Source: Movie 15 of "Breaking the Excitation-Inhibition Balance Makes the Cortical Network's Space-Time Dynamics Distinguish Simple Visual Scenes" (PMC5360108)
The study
The authors stain the exposed left visual cortex of anaesthetised, paralysed adult female ferrets with a voltage-sensitive dye (RH1838 or RH1691), image it with a 464-channel photodiode array at 1.6 kHz, and examine how population membrane potential changes in space and time when simple bars are shown on a grey screen.

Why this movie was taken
It compares signal timing between areas. It is an average of six spatially aligned animals. The stimulus is a 1° × 2° bar appearing 10.5° above the centre of the field of view and moving down at 25.4°/s for 825 ms. Each channel is normalised to its own maximum (1), removing amplitude differences but keeping phase relations. Colour scale: 0 black, through blues, green, yellow and orange, to 1 red. Magenta lines are cytoarchitectural borders between areas 17, 18, 19 and 21 (top to bottom, labelled). The centre of view is mapped at the 17/18 and 19/21 borders. The printed clock (t, apparently ms from stimulus onset) runs 0 to 738.8. No scale bar.

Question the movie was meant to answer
How does the timing of the normalised signal compare between the visual areas, and does that relation change over time?

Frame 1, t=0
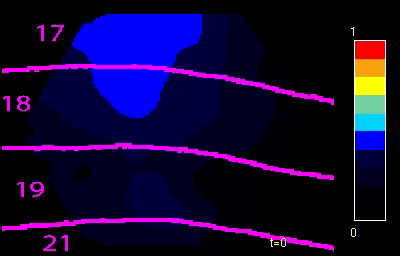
The exposed visual cortex is a set of linked retinotopic maps, areas 17, 18, 19 and 21. In carnivores, thalamic input reaches 17 and 18 most directly. Areas 19 and 21 rely more on cortical input, and feedback axons run back toward 17 and 18. The dye sits in neuronal membranes, so each channel reports summed membrane potential, mostly from dendrites in the upper layers, including subthreshold depolarisation as well as spiking. The vertical meridian is mapped along both the 17/18 and the 19/21 borders, so a bar moving down should drive two peaks that travel from lateral (upper field) toward medial cortex (lower field), about 50 ms behind the bar (PMC3691547). The first response is therefore expected on the lateral flank, and the experiment asks whether the two sites depolarise in step or with a lag. At 25.4°/s the bar reaches the centre about 413 ms after onset.

At t=0 the cortex is in its pre-response state, since retinal and thalamic delays mean that no signal from the bar can have arrived. Areas 17 and upper 18 nevertheless sit at roughly 0.4–0.5 of their own maxima, while most of 19 and 21 is lower, with a weak patch of about 0.3–0.4 near the 19/21 border. This probably reflects residual ongoing activity or the normalised baseline. Because each channel is scaled to itself, it does not show that area 17 is more strongly depolarised.

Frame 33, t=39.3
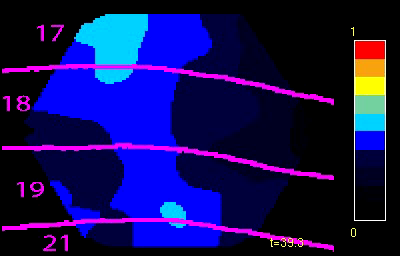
Neurons across the middle of the maps drift slightly upward before a visual response is expected, with areas 17/18 further along their own rise. By 14.8 ms part of area 17 passes 0.5 of its maximum, deep in the area and away from 18, and this zone reaches the 17/18 border by about 20 ms. A separate patch in area 19, beside the border with 21, passes 0.4 at the same time, then grows into 21 and up through 19, while the 17/18 zone extends down area 18. They join across the 18/19 border by about 34 ms, and a small 19/21 focus passes 0.5 by 37 to 39 ms.

Because the 19/21 patch appears as an island, a single wave rolling from 17 through 18 does not explain it. The place is also wrong for the bar, which is about 9.5° above centre and should first drive the lateral flank. In one animal from the same study shown this bar, significant net excitation up to about 41 ms is confined to lateral 17/18. Ongoing activity shared between the areas, perhaps over reciprocal axons, is therefore the likelier source. These small steps cannot be called a visual response.

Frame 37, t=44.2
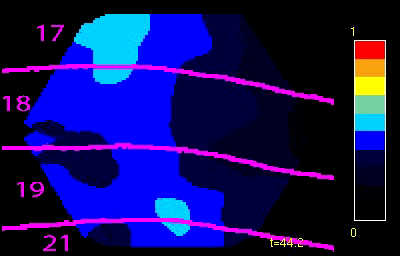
The patch at the 19/21 border is catching up in phase with the 17/18 zone. Within 5 ms the population past half its own maximum at the 19/21 border roughly doubles in extent, spreading into both areas, while the 17/18 focus grows by only about 5%. Neurons around that border are therefore climbing steadily, whereas 17/18 is near a plateau for now.

The lagging pocket astride the 18/19 border also shrinks as cells pass 0.4 from both sides, downward through 18 and upward through 19. A small separate spot at the lateral edge of the recorded cortex crosses too, so no single front sweeps the pocket. Shared subthreshold drive over a shallow gradient, plus lateral axons, would explain this. Most of the opposite, medial flank stays below 0.4, so the rise is not uniform.

The bar is still about 9.4° above centre, so an onset response should appear laterally. In one animal from the same study, significant net excitation covers about half of lateral 17/18 by 41 ms but reaches lateral 19/21 only at about 48 ms. The lateral-edge spot could therefore be an early evoked response, whereas the more central 19/21 focus is more easily explained by ongoing activity.

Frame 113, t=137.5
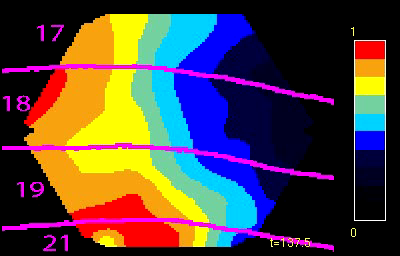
The population response is now under way, starting on the lateral flank that maps the upper field, and 19/21 has overtaken 17/18 in phase. After neurons at the 19/21 border pass 0.6 at about 66 to 71 ms, area 21 passes 0.7 at about 81 ms, then 19 at 86, 18 at 98 and 17 at 113 ms. They reach 0.9 in the same order, at about 110, 125, 135 and 140 ms, so 21 leads 18 by roughly 15 to 25 ms.

This lead need not mean that 19/21 is driven first. In one animal from the same study, significant net excitation begins in lateral 17/18 by about 31 ms and in lateral 19/21 only at about 48 ms. Feedforward drive from 17/18 therefore remains possible, with 19/21 completing its own rise faster.

Depolarisation also spreads ahead of the bar toward the medial, lower-field flank, and 19/21 leads it: at one retinotopic level the 0.4 contour passes at about 88 ms at the 19/21 border, 98 ms in 19 and 130 ms at the 18/19 border, while 17 and 18 there are still below it. Similar medial spread in 19/21 near 120 ms, followed by a wave back toward 17/18, is known for single bars (PMC3691547). The 18/19 border still climbs last on the lateral flank, as if reached from both sides. The bar is still 7° above centre.

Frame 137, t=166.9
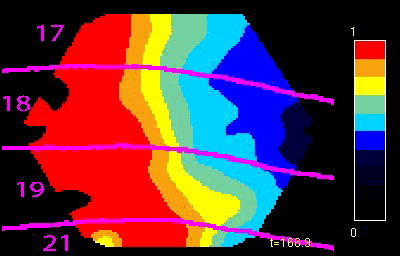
The four areas are coming into phase: neurons on the responsive lateral flank, from 17 through 21, are now together near their maxima, and the earlier 19/21 lead has largely closed there. The >0.9 zone spreads from 18 into 17 by 142 ms and continues across both areas, while its counterpart at the 19/21 border grows mainly up through 19. The two zones meet at the 18/19 border between about 155 and 162 ms, where a lagging island closes at 0.8, then 0.9. This fits convergence from two sites, probably through lateral and reciprocal feedforward-feedback axons, though parallel drive nearing its peak would look similar.

The black notches in 18 and 19 are probably channels reaching the top of the scale, not sudden repolarisation.

Medial to this zone, depolarisation spreads back from 19/21 toward 17/18. The 0.4 contour that had already crossed this part of 19 and 21 passes 18 at about 140 ms and 17 and its border with 18 at about 145 to 150 ms, and a tongue above 0.5 extends from 19 into 18. With the bar still 6.3° above centre, this is probably subthreshold spread ahead of its representation. The order and timing match the wave from the 19/21 to the 17/18 border at 115 to 160 ms, attributed to feedback axons in earlier ferret work (PMC3691547). This movie alone cannot separate feedback from delayed lateral spread.

A small pocket in 21 stays at 0.7–0.8.

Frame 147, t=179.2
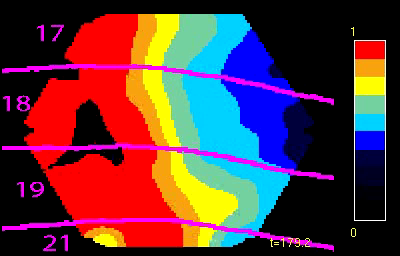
The early peak is now passing through the responsive flank, and it comes last at the 18/19 border. The blanked patches shift as bands through tissue that stays above 0.9 on both sides, which supports reading them as neurons momentarily at the top of the scale. In 19, this maximum lies near the 21 border until about 172 ms. In 18, it starts at the lateral edge and moves inward and down, and by 177–179 ms it straddles the 18/19 border. Along this lateral edge, 18 and 19 therefore peak within milliseconds of each other, with the tissue between them following by roughly 10 ms. Convergent lateral and inter-areal input could produce this, as could parallel drive with graded delays.

The match is local. Area 21 shows no such patch, and its >0.9 zone stopped growing near 160 ms and is drawing back, so 21 has probably peaked earlier and begun to repolarise. Meanwhile the >0.9 zone still creeps toward the medial flank in 17 and 18. The areas are thus beginning to diverge. More of 17, 18 and 19 on that flank passes 0.4, with the bar still about 6° above centre.

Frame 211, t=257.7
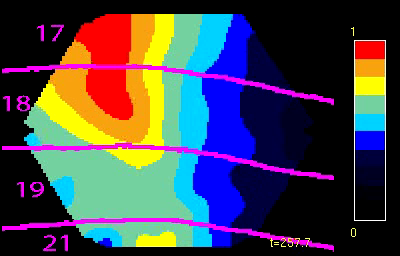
The areas separate again as the first response decays: 19 and 21 repolarise first, while neurons around the 17/18 centre-of-view site stay depolarised. By 206 ms most of 19 and 21 is below 0.9. Area 19 then loses roughly 0.1 every 12 to 15 ms until about 245 ms, when the fall slows at 0.6–0.7. Decay also sweeps up through 18 from its outer flank and the 19 border, leaving a >0.9 focus astride the 17/18 border and up into 17. Having led the rise, 19/21 now leads the fall, so the phase difference is reopening.

Transient onset drive fading, with recruited inhibition, could explain the decline in 19/21. Continuing thalamic input as the bar nears centre (about 4° above), perhaps with feedback, could sustain 17/18.

The opposite flank sinks back, much of it to 0.3–0.4, and the tongue from 19 retreats. That earlier rise was therefore a transient part of the onset response, not a steadily advancing front ahead of the bar.

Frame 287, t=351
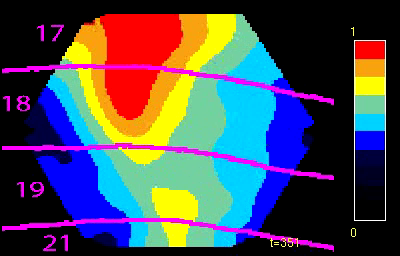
The first response bottoms out and a second, motion-related depolarisation begins, this time with 17 turning first. The >0.9 zone of 17/18 shrinks to a small focus that by about 310 ms lies almost entirely in 17, while 19 and 21 fall mostly to 0.4–0.6, leaving a 0.6–0.7 island at the 19/21 border. Area 17 starts to grow again at about 305 to 310 ms, whereas 18 and the 19/21 site turn at about 315 to 325 ms. By 339 ms a spot beside the 19/21 border passes 0.7, and by 351 ms the >0.9 zone has widened through 17 and 18. The earlier 19/21 lead has thus given way to a lead of roughly 10 to 15 ms by 17. The 18/19 border again fills in between two sites.

Meanwhile the outer, lateral flank of 18 and 19 drops below 0.4 as the medial flank climbs to 0.4–0.6, starting in 17 by about 280 ms and following in 18 and 19 by about 290 to 300 ms. Depolarisation is thus shifting across all four maps, probably as the bar's drive moves along its retinotopic path. In one animal from the same study, net excitation likewise appears in central 17/18 from about 260 ms while 19/21 still shows net loss. With the bar still 1.6° above centre, lateral and feedback axons may be depolarising neurons ahead of it, though broad receptive fields could contribute.

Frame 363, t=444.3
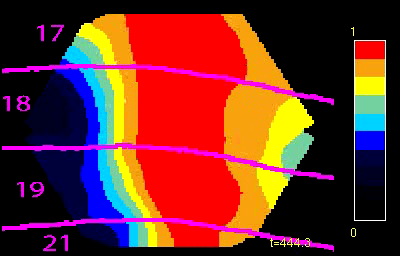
The motion-related response now brings all four areas into phase as the bar reaches the centre of view, which it passes at about 413 ms. This time neurons at 17/18 hold above 0.9 throughout, and 19/21 catches up, again from two sides. The two zones above 0.7 join across the 18/19 border by about 356 ms. The 0.8 level then pushes from 18 into 19 by 383 ms, but a separate island above 0.8 appears at the 19/21 border by 390 ms, before that tongue arrives, and the two fuse by 395 ms. The 0.9 level repeats this: it extends just past the 18/19 border by 412 ms, an isolated spot appears in lower 19 at 417 ms, they join by 422 ms and reach 21 by about 430 ms.

The late position of 19/21 reverses the onset response and fits feedforward drive from 17/18, but the islands show that no single front rolls through 18 and 19. Inter-areal axons linking matching points, or parallel inputs with staggered peaks, would explain both.

By 444 ms one continuous band runs from 17 to 21. The medial flank has climbed from about 0.4–0.6 to mostly 0.7–0.9, while the outer, lateral flank of 18 and 19 sinks below 0.4. Excitation is thus moving across the aligned maps together, probably tracking the bar, with fading input and perhaps inhibition behind it.

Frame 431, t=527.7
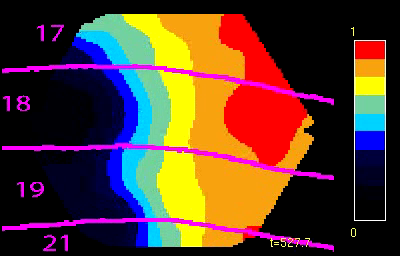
The motion-related response now sweeps on across all four maps nearly in phase, consistent with neurons tracking the bar as it moves from about 0.8° to 2.9° below centre. On the opposite flank, which probably represents this lower visual field, cells in 17, 19 and 21 mostly exceed 0.9 by 471 ms, leaving only an edge pocket around the 18/19 border behind. The blanked patches, read as before as channels at maximum, appear first in 18 near 17, then by 486 ms span 17, 18 and the top of 19. Peaks in these areas thus fall within roughly 15 ms, with 18 perhaps slightly early.

Repolarisation follows from the outer flank, fastest between about 486 and 515 ms, then slowing. Area 19 drops to 0.8–0.9 while 17 and 18 keep a >0.9 zone, and 21 only a small spot, so a small phase difference reopens in decay, as after onset. Sustained thalamic drive to 17/18 could explain this; withdrawn input, perhaps with inhibition, probably deepens the trough behind the bar.

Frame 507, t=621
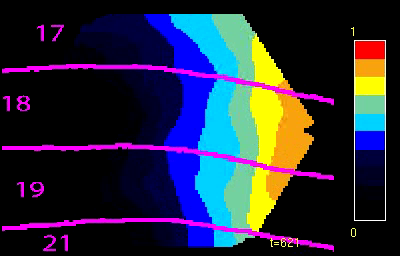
Neurons in all four areas now repolarise almost as one, in a wave that crosses the maps from the outer flank toward the opposite flank. This is probably the trailing side of the motion response as the bar moves from 2.9° to 5.3° below centre. The 0.4 level advances by similar amounts in 18, 19 and 21. Area 17, whose outer flank had lagged above 0.4, drops faster, so this level now runs fairly straight across the borders.

The fall was not immediate everywhere: cells in 19 rise above 0.9 again by 545 ms and join 18 in a shared >0.9 band by 560 ms, so the phase difference I noted at 528 ms was brief. The 18/19 edge pocket passes 0.9 in the same step, then stays high until about 604 ms, after 17 and 21 have fallen. By 621 ms no area exceeds 0.9.

Because the bar is still on, this decay is not an offset response. Drive moving beyond the imaged representation best explains it, perhaps helped by inhibition. Reciprocal inter-areal axons could keep the areas aligned, though parallel retinotopic input would too.

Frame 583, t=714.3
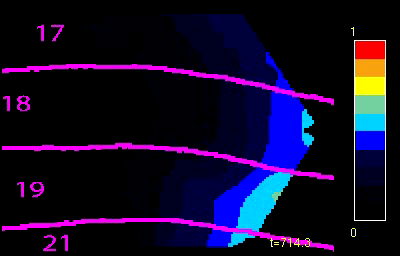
The motion-related response collapses across the visual cortex, and the areas separate again, with neurons in 17 repolarising first, then 18, while 19 and 21 hold on longest. At first the shared wave of decay continues, but from about 638 to 668 ms it stalls. Cells in 21 and 19 depolarise again: the zone above 0.5 roughly triples in 21 and grows by about a quarter in 19, its edge moving back toward the lateral flank, and the >0.8 zone spreads down 19 to the 21 border. The pause is shared but weaker in 17, whose 0.5 zone merely holds, while the medial edge of 18 recovers above 0.8 only briefly, at about 654 ms. All areas then fall, 17 fastest from about 670 ms, 19 losing roughly 0.1 every 15 ms. By 714 ms most of 17 is below 0.4, whereas the remaining flank of 19/21 is at 0.5–0.6. The near-synchronous decay I described at 621 ms was therefore temporary.

This order reverses the onset response, in which 19/21 decayed first. In one animal from the same study, significant net loss likewise ends in 19/21 by about 640 ms but continues at medial 17/18. Larger receptive fields and recurrent activity in 19/21 probably prolong drive from the bar, now 7.6° below centre and still on. If feedback accompanies that late activity, it is not enough to sustain 17. Normalisation may exaggerate a small rebound.

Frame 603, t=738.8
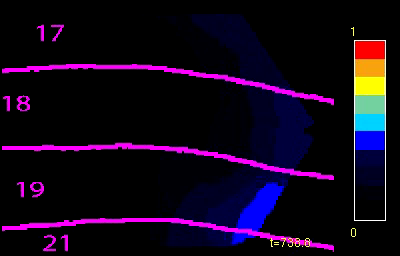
The motion-related response is ending in sequence, with 17 repolarising first, then 18, while neurons in 19 and adjoining 21 stay relatively depolarised. The last strip of 17 falls below 0.4 by about 722 ms and 18 follows by 731 ms. Area 18 is below 0.5 by 717 ms, but 19 reaches that level only around 731 ms, a lag of roughly 15 ms. At 739 ms a 0.4–0.5 zone still crosses the 19/21 border, but it has lost more than half its extent since 714 ms and its loss is not slowing, so 19/21 is following 17/18 down rather than holding a sustained response.

The bar, now 8.3° below centre, is still on, so drive leaving the mapped region, rather than stimulus offset, probably explains the decay. Larger receptive fields and recurrent input could prolong activity in 19/21.

About three quarters of 17 and 18, and more than half of 19 and 21, end below their level at t=0, suggesting elevated activity then or inhibition now. Across the movie the phase relation is not fixed: 19/21 leads after onset, 17/18 leads into the motion response, the areas converge as the bar passes centre, and 19/21 finally lags.

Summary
Areas 17, 18, 19 and 21 are linked retinotopic maps, with the vertical meridian along the 17/18 and 19/21 borders, so one downward bar drives two sites that travel from lateral to medial cortex; the dye reports population membrane potential, including subthreshold depolarisation. At t=0, 17 and upper 18 already sit at about 0.4–0.5 of their maxima, probably from ongoing activity or baseline. A first response, probably to bar onset, builds from about 50 ms on the lateral flank of all four maps and peaks there around 160–180 ms, with 19/21 reaching each level first and the 18/19 border filling last. Between about 90 and 150 ms a weaker depolarisation spreads medially ahead of the bar, first in 19/21, then 18, then 17. By 258 ms 19/21 has decayed while a focus across the 17/18 border stays above 0.9. A second depolarisation starts in 17 near 305–310 ms and in 19/21 near 320 ms. As the bar passes centre (about 413 ms), one band comes to link 17 to 21, then moves together toward the medial flank by 528 ms, leaving a trough behind. Decay follows, with a pause at 638–668 ms, finishing with 17 lowest and 19/21 highest at 739 ms, with the bar still on.

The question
The phase relation changes over time. In the onset response 21 leads 18 by about 15 ms at 0.7 and 25 ms at 0.9 (137.5 ms); the lateral flank is near maximum together by about 167 ms, and 19/21 decays first (257.7 ms). In the motion response 17 turns up roughly 10–15 ms before 19/21 (351 ms), and 19/21 reaches high levels later. From 444 to 621 ms the areas run nearly in phase, with contours crossing the borders almost continuously (527.7 ms). Finally 19/21 outlasts 17/18 (714–739 ms).

The movie answers the timing question clearly for this average, but only partly overall. Being ahead in normalised phase is not being driven first: in one animal from the same study, significant net excitation begins in lateral 17/18 about 17 ms before 19/21. The movie cannot show animal-to-animal variation or separate feedforward, feedback, lateral and parallel drive.

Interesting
First, depolarisation runs ahead of the bar with 19/21 in the lead: at one medial level the 0.4 contour passes the 19/21 border at about 88 ms, 18 at 140 ms and 17 at 145 ms, with the bar more than 6° above centre. It matches a wave from 19/21 to 17/18 attributed to feedback (PMC3691547), but slower lateral spread within 17/18 could look similar. The order is clear, its cause moderate; cool 19/21 reversibly, and record spikes with intracellular potential in 17/18.

Second, the lateral flank of 18 falls below its t=0 level by about 500–515 ms and that of 19 by about 550 ms. This could reflect active inhibition behind the bar, withdrawn input or elevated initial activity. Net loss of excitation behind single bars has been read as net inhibition (PMC3691547). The drop is clear, its cause uncertain; measure inhibitory conductance, or apply local GABA-A block, with blank-trial baselines.

Third, decay pauses at 638–668 ms: 21 and 19 rise again while 17 only holds and 18 recovers briefly at its medial edge, and 19/21 then decays last. Recurrent activity or larger receptive fields could prolong their drive. Low confidence for the rebound, moderate for the late decay; test single animals without normalisation, vary bar speed and path, and cool 17/18 or 19/21 reversibly.

